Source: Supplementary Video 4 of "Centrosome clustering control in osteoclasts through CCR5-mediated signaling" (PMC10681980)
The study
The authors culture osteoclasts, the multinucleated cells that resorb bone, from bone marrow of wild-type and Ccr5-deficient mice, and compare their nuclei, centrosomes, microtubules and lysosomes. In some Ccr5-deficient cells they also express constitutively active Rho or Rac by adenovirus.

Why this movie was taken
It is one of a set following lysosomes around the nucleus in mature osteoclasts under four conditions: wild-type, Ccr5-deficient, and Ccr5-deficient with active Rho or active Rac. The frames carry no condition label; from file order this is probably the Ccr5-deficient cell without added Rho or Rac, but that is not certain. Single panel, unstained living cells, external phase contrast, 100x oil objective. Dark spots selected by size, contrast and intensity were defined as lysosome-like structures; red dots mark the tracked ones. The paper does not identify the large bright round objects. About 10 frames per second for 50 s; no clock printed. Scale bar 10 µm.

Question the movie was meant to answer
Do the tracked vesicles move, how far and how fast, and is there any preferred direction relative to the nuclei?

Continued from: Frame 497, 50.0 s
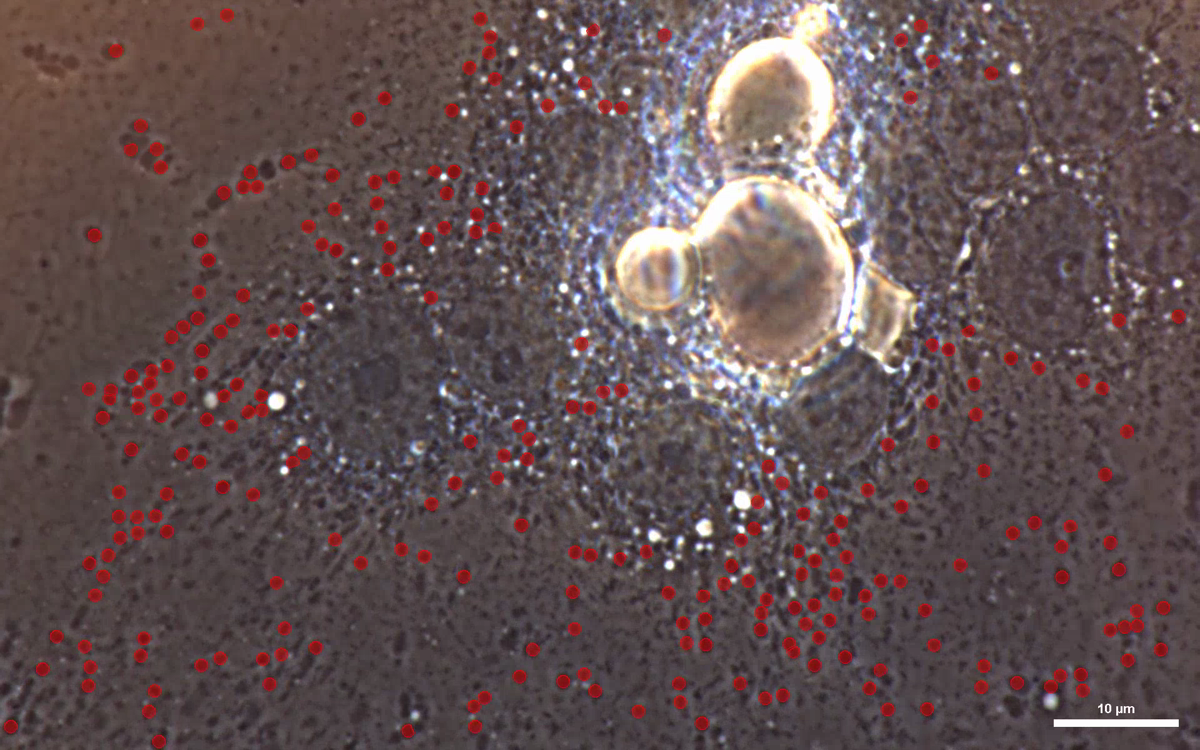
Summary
In osteoclasts generally, kinesin and dynein carry lysosomes along microtubules, supplying the bone-facing membrane with acid pumps and proteases. This probable Ccr5-deficient cell keeps its marked lysosome-like vesicles dispersed through the perinuclear and thin peripheral cytoplasm. Over each 6 s interval the typical marked vesicle moves only about 0.07 µm, and nearly all move less than 0.2 µm. Over 50 s the typical net shift is about 0.4 µm, and only about one in twenty-five exceeds 1 µm, at 0.02 to 0.03 µm/s. These shifts are not independent: whole regions creep together, and the unmarked cytoplasm creeps with them. Displacement also grows faster than diffusion predicts, so the pool is slow and carried rather than strictly confined. Directed transport does occur. One marked vesicle below the lower central nucleus moves about 1.6 µm inward between 25 and 50 s, and several unmarked bright granules run 1 to 2.4 µm at 0.3 to 0.7 µm/s. Tethering, crowding or balanced motors may hold the marked vesicles back; none can be seen here.

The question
Partly answered. The marked vesicles move, but slowly: about four in five finish within 0.6 µm of their start, and the farthest travels about 1.7 µm. The pool as a whole shows almost no preferred direction relative to the nuclei, because regions oppose each other. Vesicles below the two lower central nuclei drift away by about 0.3 µm, those below the left nucleus drift toward it by about 0.6 µm, and those above the left pair move away by about 0.7 µm. Tracking covers mainly slow, dark, rounded spots and misses the granules that run; where two spots touch, a mark can hop between them and imitate a step. In living osteoclasts, secretory lysosomes can also form microtubule-dependent tubules (PMC9945426), which spot tracking would overlook. Any effect of CCR5, Rho or Rac needs matched analysis of the other movies and a confirmed condition label.

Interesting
First, vesicles and unmarked cytoplasm creep together in regional patterns, while the left and lower central nuclei move 0.2 µm or less and the far-right nucleus moves about 0.5 µm. This could be actin-driven flow, slow spreading or a moving microtubule network. The creep is clear, its cause is not; imaging actin and microtubules with the vesicles, then inhibiting myosin II, would test it.

Second, the vesicle below the lower central nucleus starts moving inward at about 25 s and gains speed, to about 0.1 µm/s at the end. It could be pulled by dynein against a load. The movement is clear, the mechanism a guess; LysoTracker imaging with acute dynein inhibition would test it.

Third, some bright granules run while marked vesicles nearby hardly move. The clearest travels about 2.4 µm toward the nuclei between 25 and 31 s, and another moves outward soon after. Tracks and motors therefore probably work, and the slowness may be selective for the dark vesicles, for example through contacts with the endoplasmic reticulum, which slow lysosomes in other cells (PMC8316374). The runs are clear, the granules' identity unknown; lipid-droplet and LAMP1 labels, with nocodazole, would distinguish the possibilities.

